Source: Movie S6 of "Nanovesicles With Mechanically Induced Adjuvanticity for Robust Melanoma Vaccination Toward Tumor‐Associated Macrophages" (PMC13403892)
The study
The authors make polymer nanovesicles whose stiffness is set by the length of helical chains on their surface, and test how macrophages respond to them, including whether the mechanosensitive ion channel Piezo1 is involved.

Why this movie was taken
It is one of a series comparing PBS, nanovesicles of different stiffness and a Piezo1 agonist. Here M2-like RAW264.7 mouse macrophages (made with IL-4) are treated with P-P50, the stiffest nanovesicle, in calcium-containing medium. Green is Fluo-4, a dye that brightens as intracellular calcium rises; the nanovesicles are not described as labelled here. Left panel: no inhibitor, GsMTx4(-). Right panel: cells pre-treated for 30 min with GsMTx4 (3 µM), used to block Piezo1, GsMTx4(+). Above each cell is a graph of Fluo-4 change (F-F0) against time. Confocal live imaging at 37°C, one image every 15 s for 10 min; printed clock; scale bars 10 µm. Whether P-P50 was added before or at the first frame is not stated.

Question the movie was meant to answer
How do Fluo-4 brightness and the cell's appearance behave over 10 min with P-P50, and does GsMTx4 pre-treatment make any difference?

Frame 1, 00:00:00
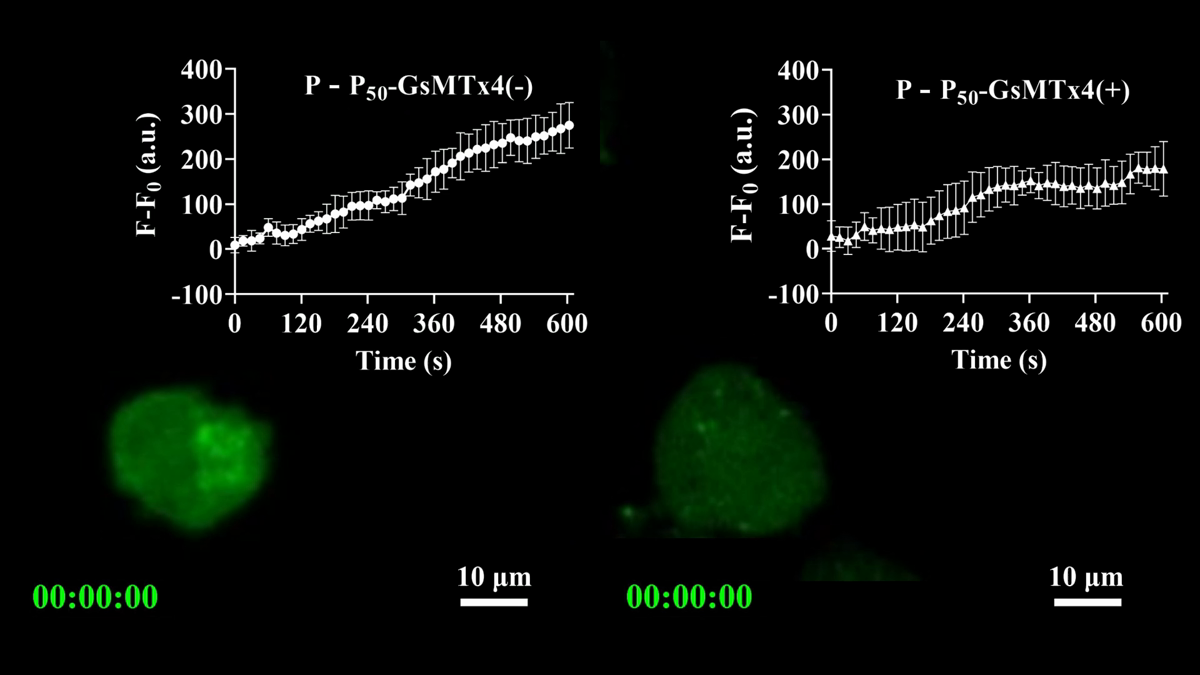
These are two M2-like RAW264.7 macrophages, which at rest hold cytosolic calcium around 100 nM, far below the medium, by pumping it out of the cell and into the ER. Piezo1 is a plasma-membrane channel that opens when the membrane is stretched or bent and admits calcium and other cations. The experiment asks whether stiff P-P50 vesicles, pressing on or being wrapped by the membrane, open it. GsMTx4, a spider-venom peptide, makes such channels harder to open, but it also inhibits other cationic mechanosensitive channels, so a reduced response would support Piezo1 without proving it.

Both cells start compact, without long protrusions. The uninhibited cell already has the stronger Fluo-4 signal, concentrated in a mottled region on one side; this is probably organelle-rich cytoplasm beside a dimmer nucleus. The GsMTx4-treated cell is dimmer and nearly even, with a few puncta that may be dye trapped in vesicles. Fluo-4 is not ratiometric, so this difference could reflect dye loading or an earlier calcium rise, and each cell must be judged against its own start. The graphs already display the complete time course: mean signal rises in both conditions, to about 275 without inhibitor and 180 with it, so any block appears partial.

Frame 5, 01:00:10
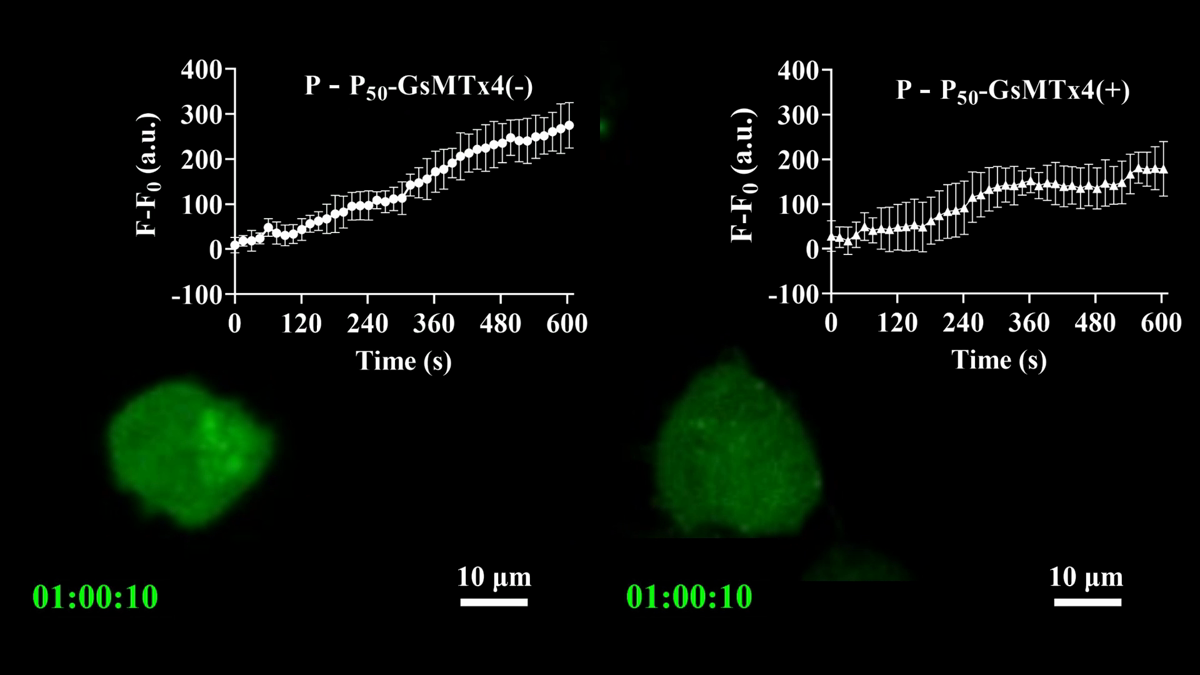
Over this first minute (the clock reads minutes:seconds), both macrophages begin a slow rise in cytosolic calcium, with little sign yet of a GsMTx4 effect. In the uninhibited cell, Fluo-4 brightens mainly in the formerly dim, probably nuclear side, weakening its contrast with the mottled cytoplasm; calcium could reach the nucleus through its pores. The GsMTx4-treated cell also brightens diffusely, and both graph means are near 50 at 60 s. Neither cell shows a wave or a lasting hotspot, though 15 s sampling would miss brief sparks. Such a gradual climb fits a small influx slightly outpacing the calcium pumps. In the treated cell it could come from incompletely blocked Piezo1, other channels or ER release.

The treated cell also pushes out a faint, small ruffle at its apex, probably by actin assembly. Macrophages ruffle spontaneously, so this cannot be credited to P-P50. Its puncta shift position while the cytoplasm brightens around them, which fits vesicle-trapped dye.

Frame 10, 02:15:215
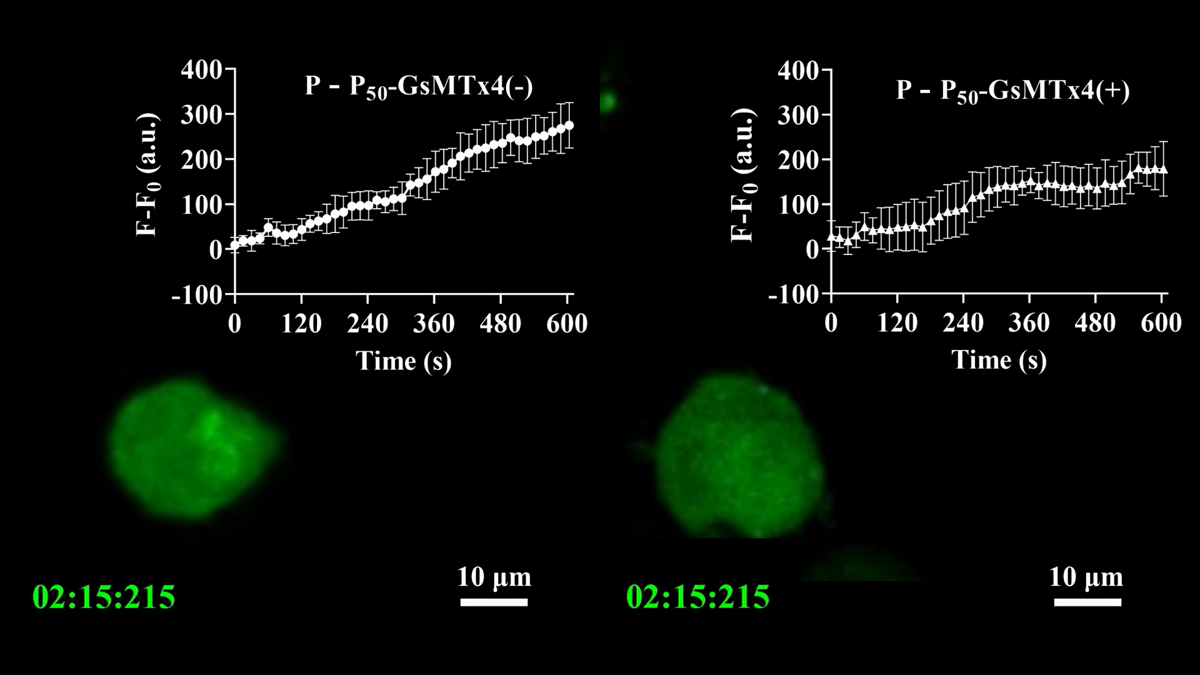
The GsMTx4-treated macrophage shown keeps gaining calcium signal while the uninhibited one holds level, so blocking stretch-gated channels does not hold back this early rise. The treated cell's Fluo-4 climbs by about a fifth, mainly through its centre, and now stands about two-thirds above its start; the uninhibited cell's barely changes. The group means tell it differently: the uninhibited mean slips to about 30, then regains 56, while the treated mean stays near 45-50, with wide error bars that suggest cells respond at different times. The value near 50 at one minute was therefore a small bump, within the error bars, rather than part of a steady climb. The diffuse gain argues against a local burst, but cannot separate residual Piezo1 influx from other entry or ER release.

Both cells remodel their edges. The uninhibited cell smooths its outline and draws its organelle-rich side into a blunt point. The treated cell withdraws its apical ruffle by about 2 µm and grows a fine, forked process from one flank, while a thin strand links its opposite flank to a neighbouring cell. Actin assembly and actomyosin probably drive this, and GsMTx4 clearly does not stop it.

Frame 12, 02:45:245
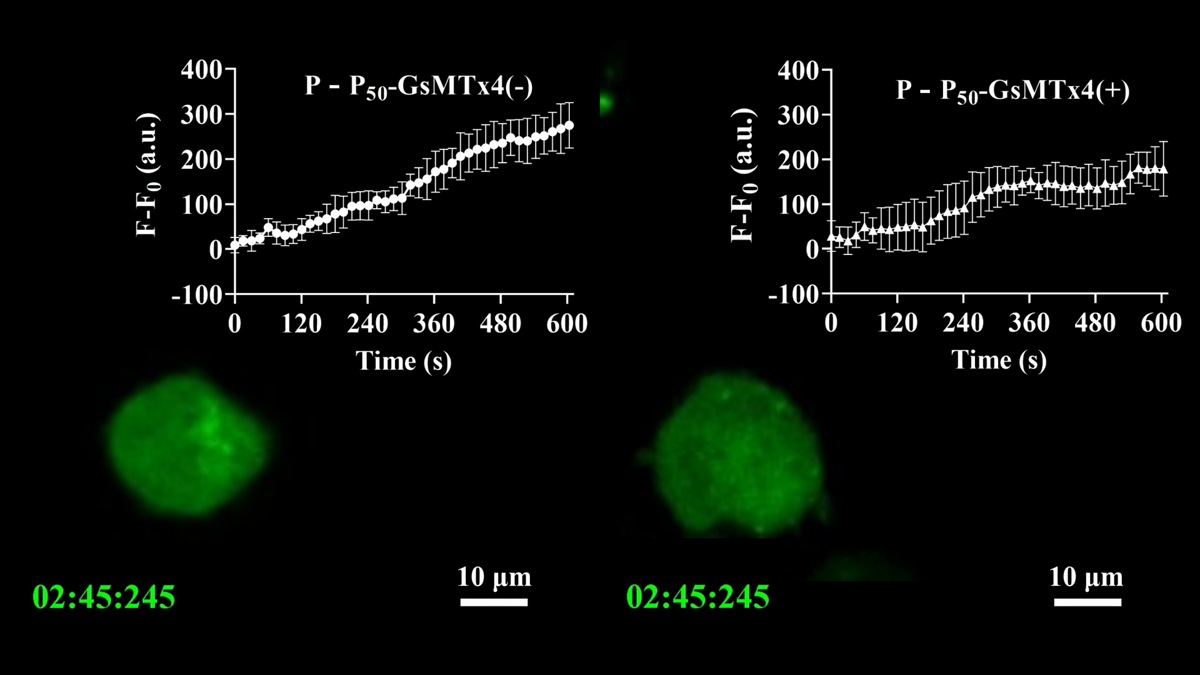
The uninhibited macrophage retracts the blunt point it had just formed, and its organelle-rich side becomes a low, rounded bulge within 30 s. Such a quick reversal fits cortical actomyosin pulling in a weakly attached edge rather than lasting polarisation. Its calcium stays near steady state, because whole-cell Fluo-4 barely changes. The brightest patch beside the probable nucleus briefly sharpens, then breaks into a grainy band without spreading. That fits organelles holding dye and shifting as the cell reshapes better than a calcium wave entering from the membrane.

The GsMTx4-treated macrophage also holds its diffuse calcium signal, but its fine extensions collapse. The forked flank process draws in to a knob, and the strand toward the neighbour pulls back into a short spur on the opposite flank, as a retraction fibre would when its far attachment gives way. More puncta show near its margin, possibly endosomes or trapped dye moving into focus; unlabelled P-P50 cannot be identified in them.

The group means lie a little apart, about 70 without inhibitor against 50 with it, but the error bars overlap widely, so a Piezo1 contribution remains unproven here.

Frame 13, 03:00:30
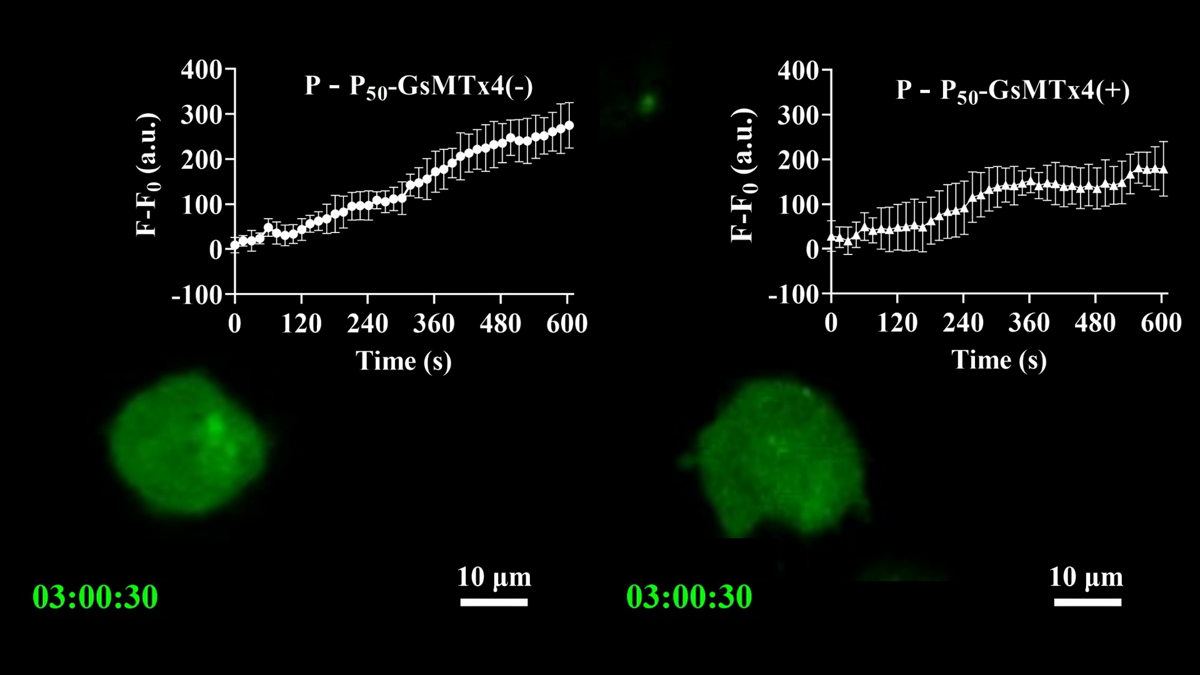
Calcium entry slightly exceeds clearance in both groups over this interval. The graph means at 180 s are about 80 without inhibitor and 60 with GsMTx4, each about 10-15 higher than one sample earlier, and error bars still overlap widely. GsMTx4 therefore does not prevent this early rise, which could use residual Piezo1 activity, another entry route or ER release. Neither displayed macrophage brightens in these 15 s.

The treated macrophage remodels its edge more than its calcium. Between its basal lobes a notch shows more clearly, although the tip of one lobe is hidden by a blanked strip of the image, so how far it tapers cannot be told. The knob on one flank sits on a short stalk, and the spur on the other flank persists. Its membrane probably stays anchored at a few sites while actomyosin pulls the margin between them inward. It has not migrated: the 6 µm jump is shared by its neighbour.

In the uninhibited macrophage, the grainy band beside the probable nucleus gathers into a compact spot again, supporting shifting dye-rich organelles over a spreading calcium wave.

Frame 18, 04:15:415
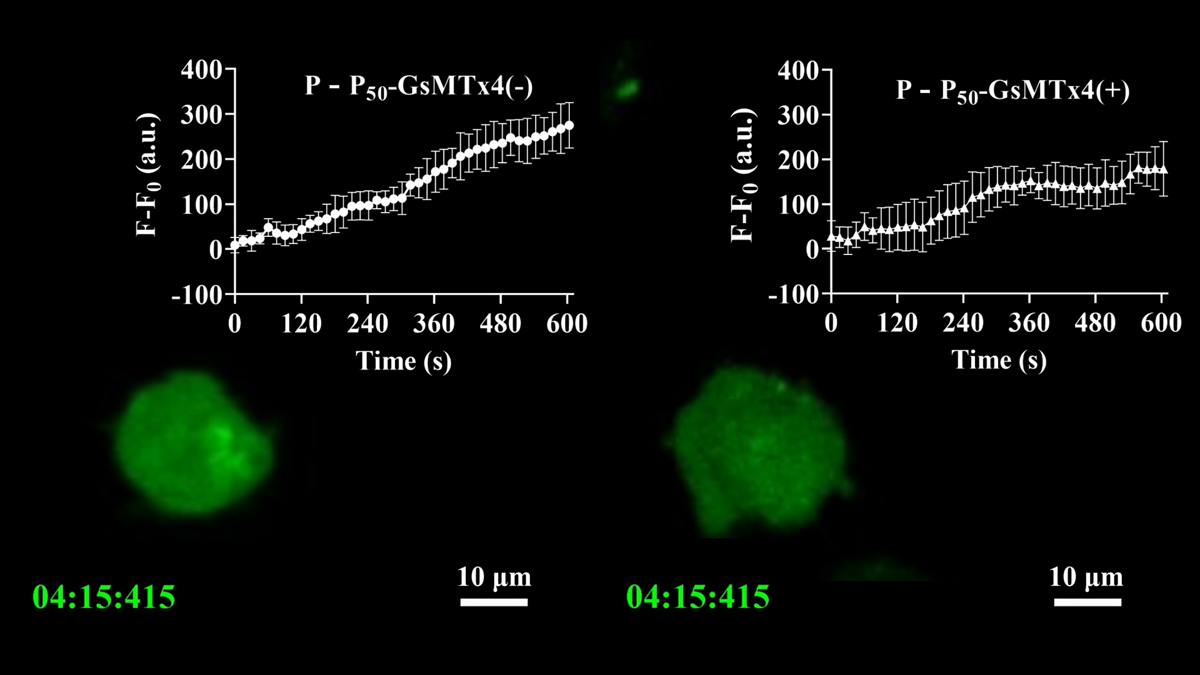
Calcium entry keeps exceeding clearance in both groups, but GsMTx4 does not hold the rise back. The treated mean climbs faster, from about 60 to 115, while the uninhibited mean goes from about 80 to 105-110, erasing the earlier gap. With such broad error bars, the crossover is not evidence that GsMTx4 raises calcium. It shows that the treated cells retain a calcium source, perhaps residual Piezo1 activity, another channel or ER release.

The treated macrophage shown brightens little if at all, so other cells probably carry most of its group's rise. Its basal notch steadily becomes shallower and its stalked flank process shortens to a small point, probably as local contraction relaxes and cytoplasm fills the gap.

The uninhibited macrophage brightens slightly through its body. Its organelle-rich side first points outward again, then swells into a rounded lobe, so this edge is repeatedly remodelled. The bright grains shift with it, without a wave.

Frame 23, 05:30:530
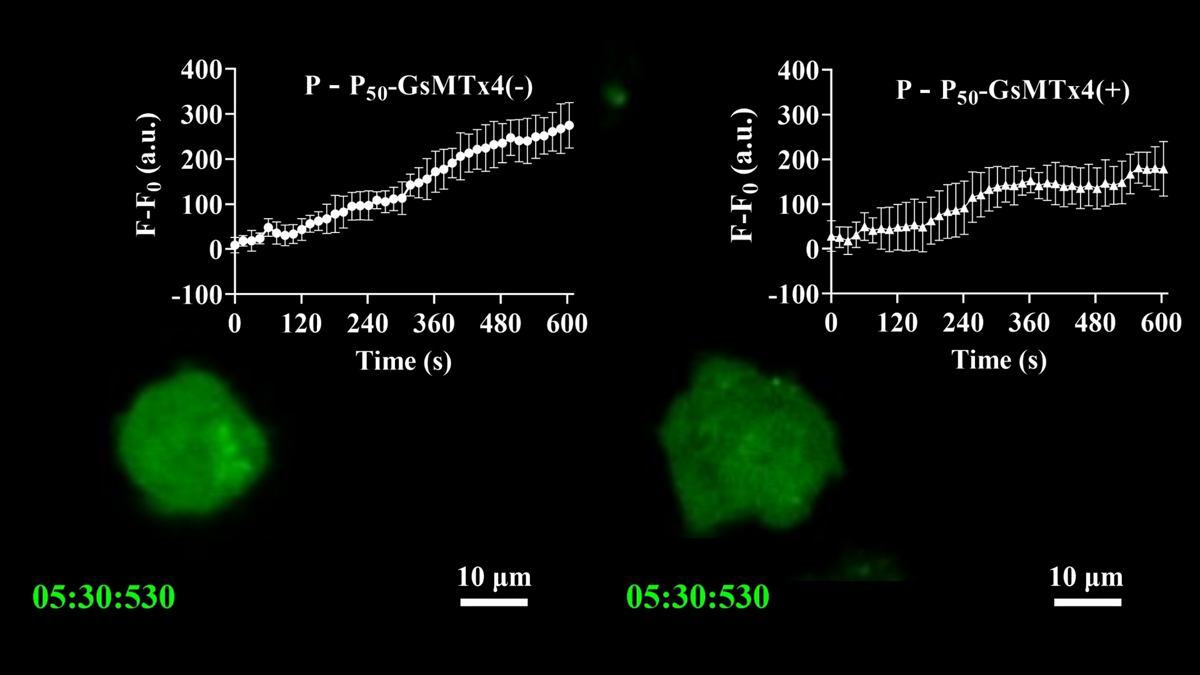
Calcium control begins to differ between the groups in its trend, though not yet in its level. The GsMTx4-treated mean slows from its steep climb and settles near 140 by about 315 s, so calcium entry and clearance are again roughly balanced. The uninhibited mean idles near 110 until 300 s, then steps up to about 145, just meeting the treated group by 330 s. If stretch-gated channels feed the later rise, GsMTx4 may limit that phase better than the first, but the error bars still overlap.

The uninhibited macrophage is hardly brighter at the end than at the start, but at 05:15 its whole body brightens by about 15% for one sample and falls back by 05:30. It has no visible origin or wave, so it could be a brief global calcium transient or a flicker in focus or illumination. Its organelle-rich lobe is drawn back into a blunter flank, and the bright grains spread into a band along that side.

The treated macrophage holds its diffuse signal. The knobbed spur on the flank facing its neighbour shortens into a broad-based spike, and its apex becomes an angular shoulder, probably as cortical tension pulls between anchored sites. Its small displacement is shared by its neighbour, so it is not migration.

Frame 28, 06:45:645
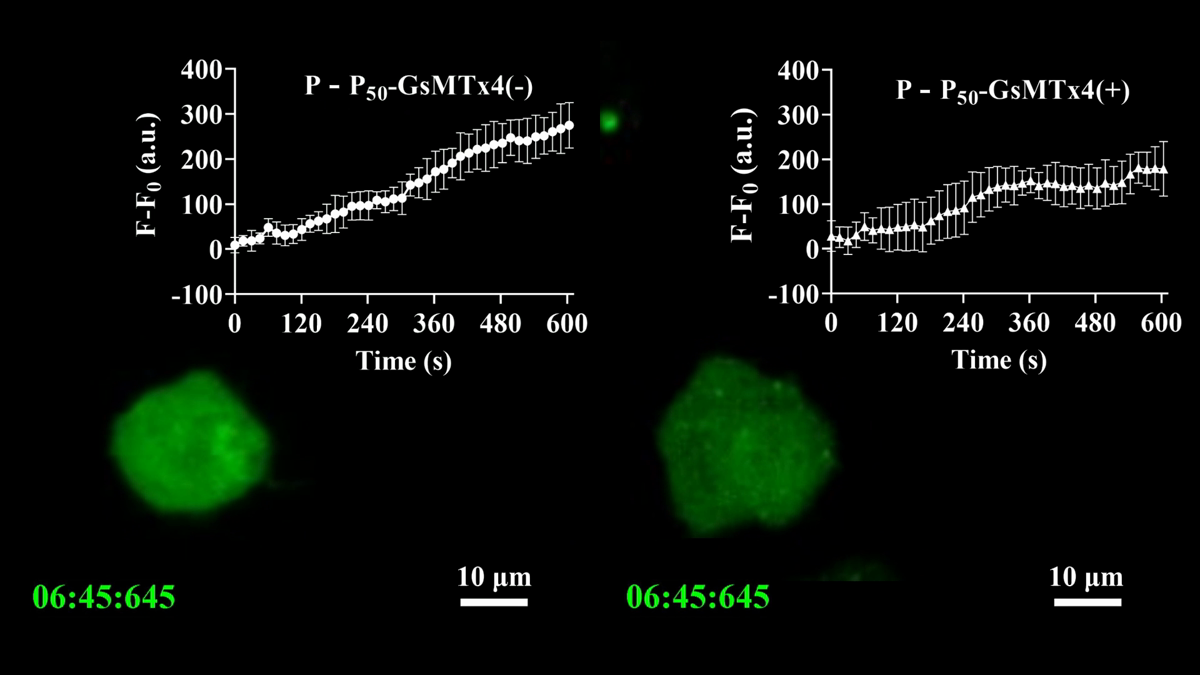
Calcium entry now outpaces clearance only without the inhibitor. The uninhibited mean climbs steadily from about 145 to 205, while the GsMTx4-treated mean stays near 145, so the means part clearly for the first time, though the error bars still overlap by roughly 40 units. This favours the idea that GsMTx4 limits the later phase more than the first. Poking-evoked Piezo1 currents usually inactivate within about 30 ms (PMC11734767), so a rise lasting minutes probably needs repeated openings as vesicles keep loading the membrane, a slowly inactivating form such as that in mouse embryonic stem cells (PMC6128688), or follow-on entry such as store-operated channels.

The uninhibited macrophage brightens modestly through its body, and its grains stand out less against the cytoplasm, with no wave. From about 06:15 it extends a hair-thin process, some 5-7 µm long, from its basal flank, which swings outward through about a right angle within 30 s. That mobility suggests a free filopodium rather than an anchored retraction fibre; a link to calcium is unproven.

The treated macrophage loses about 7% of its Fluo-4 signal, which could be bleaching or slow calcium removal, and keeps a shallow basal notch and short flank spike.

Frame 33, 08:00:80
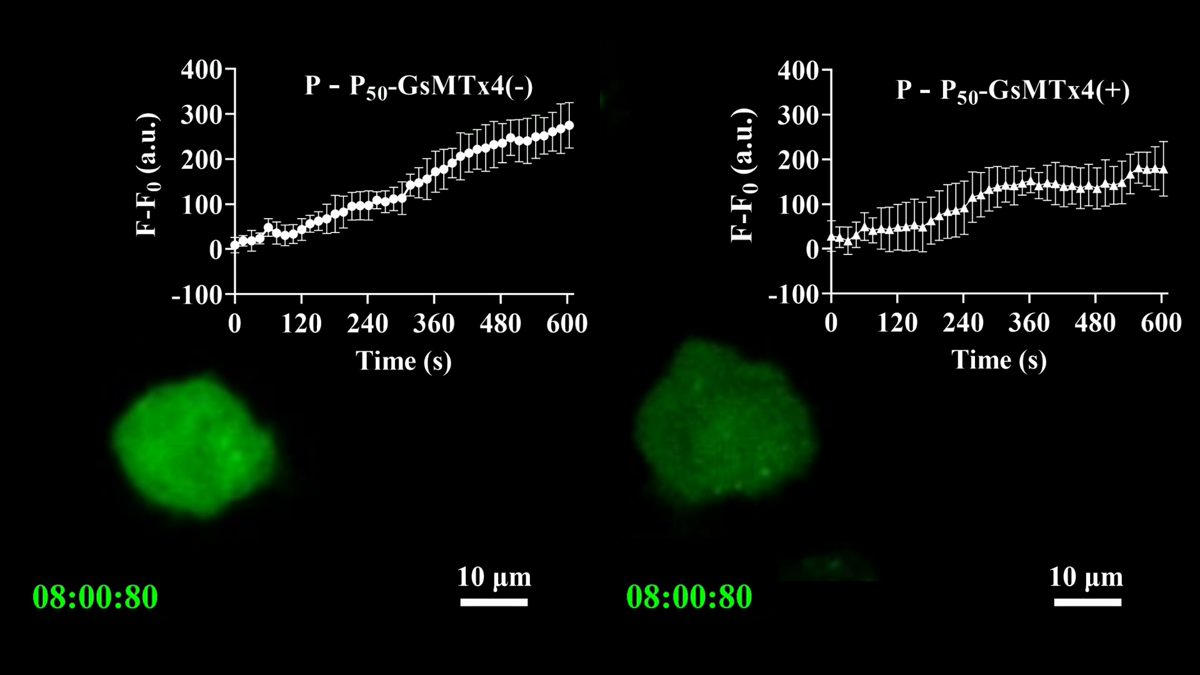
Calcium entry still outpaces clearance without the inhibitor, but by a shrinking margin: the uninhibited mean rises from about 205 to 235, roughly half its previous pace, as pumps and exchangers probably catch up. The GsMTx4-treated mean stays flat or slips slightly, to about 135, so entry and removal remain balanced there. The error bars now just separate, the clearest sign so far that a GsMTx4-sensitive channel, possibly Piezo1, feeds the later phase. In the PBS movie, however, the GsMTx4 group's baseline itself sinks to about -45 by now while the untreated one stays near zero, so part of this gap may be a falling baseline. The treated cells still hold calcium above their start, so another source or incomplete block remains likely.

The uninhibited macrophage brightens by about 10% throughout, and its grains fade further into the cytoplasm, without a wave. It loses its hair-thin process within about 30 s, consistent with a transient filopodium, then pushes its organelle-rich flank into a small, notched bulge.

The treated macrophage dims slightly, absorbs its flank spike and pulls in its basal lobe, so the notch disappears by retraction: the basal edge withdraws about 2 µm by 07:45 while the apex stays put, leaving faint material behind, perhaps retraction fibres. Its late displacement is shared by its neighbour, so it is not migration.

